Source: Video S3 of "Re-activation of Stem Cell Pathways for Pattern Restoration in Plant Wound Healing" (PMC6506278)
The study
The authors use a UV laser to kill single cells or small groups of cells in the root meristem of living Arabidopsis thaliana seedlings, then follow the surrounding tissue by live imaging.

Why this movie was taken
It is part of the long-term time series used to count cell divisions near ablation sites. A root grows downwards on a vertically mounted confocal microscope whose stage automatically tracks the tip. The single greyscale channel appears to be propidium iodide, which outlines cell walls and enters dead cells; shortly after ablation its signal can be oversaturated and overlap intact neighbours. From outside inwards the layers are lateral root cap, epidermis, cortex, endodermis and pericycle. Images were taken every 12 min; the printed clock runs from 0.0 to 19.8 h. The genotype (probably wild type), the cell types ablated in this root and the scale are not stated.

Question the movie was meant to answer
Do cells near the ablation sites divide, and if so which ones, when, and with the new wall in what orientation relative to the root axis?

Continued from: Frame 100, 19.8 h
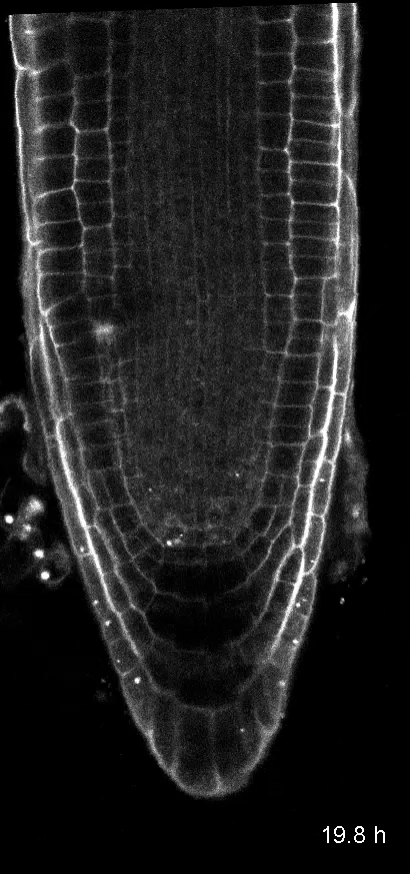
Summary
The root meristem repairs itself within fixed walls. Dead cells stay in their files, so living neighbours must expand and divide to replace them. At 0 h, dye-filled corpses lay at two sites on one flank; the other flank held an isolated corpse and, rootward of it, a stretch of dead inner root cap cells. At about 4 h, the cortical cell inside the upper corpse divided parallel to the root axis. Her outer daughter pushed into the corpse, widened by about 40% between 8.8 and 11 h, and divided transversely near 14.2 h. Her lineage left view by about 16.4 h, before any fate could be read. On the opposite flank, three neighbouring epidermal cells lying against the dead cap divided with lengthwise or oblique walls between about 7.5 and 12 h. At the deeper wound, the endodermal cell inside the corpse was already split when it came into view near 17 h.

Growth continued meanwhile. The stretch from the deeper corpse to the quiescent centre region lengthened by roughly 80% between 2.2 and 19.4 h, while that corpse shrank to a remnant between swelling neighbours. The root cap shed an outer layer late, and the stem cell region stayed orderly.

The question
Yes: cells near the ablations divide, and the reoriented divisions lie on the inner side of the dead cells. The cortical cell's axis-parallel wall was absent from its visible end at 3.6 h and present from 4.0 h; 8.8 h shows it best. Epidermal cells beside the dead cap gained lengthwise or oblique walls at about 7.4–7.8, 9.8–10.2 and 11.4–12.0 h; 13–15 h shows all three. The endodermal wall is clearest at 18.0–19.0 h, its time unknown. This agrees with reports that the inner cell usually replaces a killed one (PMC10685261). Cross walls also formed: in the epidermal cell shootward of the upper corpse at 4.2–4.4 h, but also in the next two cells up the file at about 3.0 and 3.6 h, so this is probably ordinary proliferation. Cross walls rootward of that corpse at 9.4–11 h coincide with a shift of section and are not counted. The isolated opposite corpse went out of focus. One drifting section, without an unwounded root or fate marker, gives neither rates nor restored identity.

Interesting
First, the side of contact seems to set the division plane. Inner neighbours at three sites divided along the axis, while epidermal cells above the upper corpse kept ordinary cross walls; yet another cortical cell beside that corpse also showed one. The pattern is fairly clear, the cause unknown. Test by ablating defined neighbours while imaging microtubule and cell-cycle reporters.

Second, growth may clear space as well as divisions fill it. A gap opened between the upper dead cells from about 11 h, and between 6.2 and 14.8 h the file between the wounds doubled in length while that from the deeper wound to the quiescent centre region grew by about 40%. I am moderately sure; three-dimensional tracking and slowed growth would test whether elongation separates corpses.

Third, the reoriented epidermal divisions came in three cells, hours apart, beside one patch of dead cap. Each cell may respond to its own contact, or a signal may spread slowly. Ablating single cap cells with auxin and cap-identity reporters would distinguish these and show whether the outer daughters become cap.

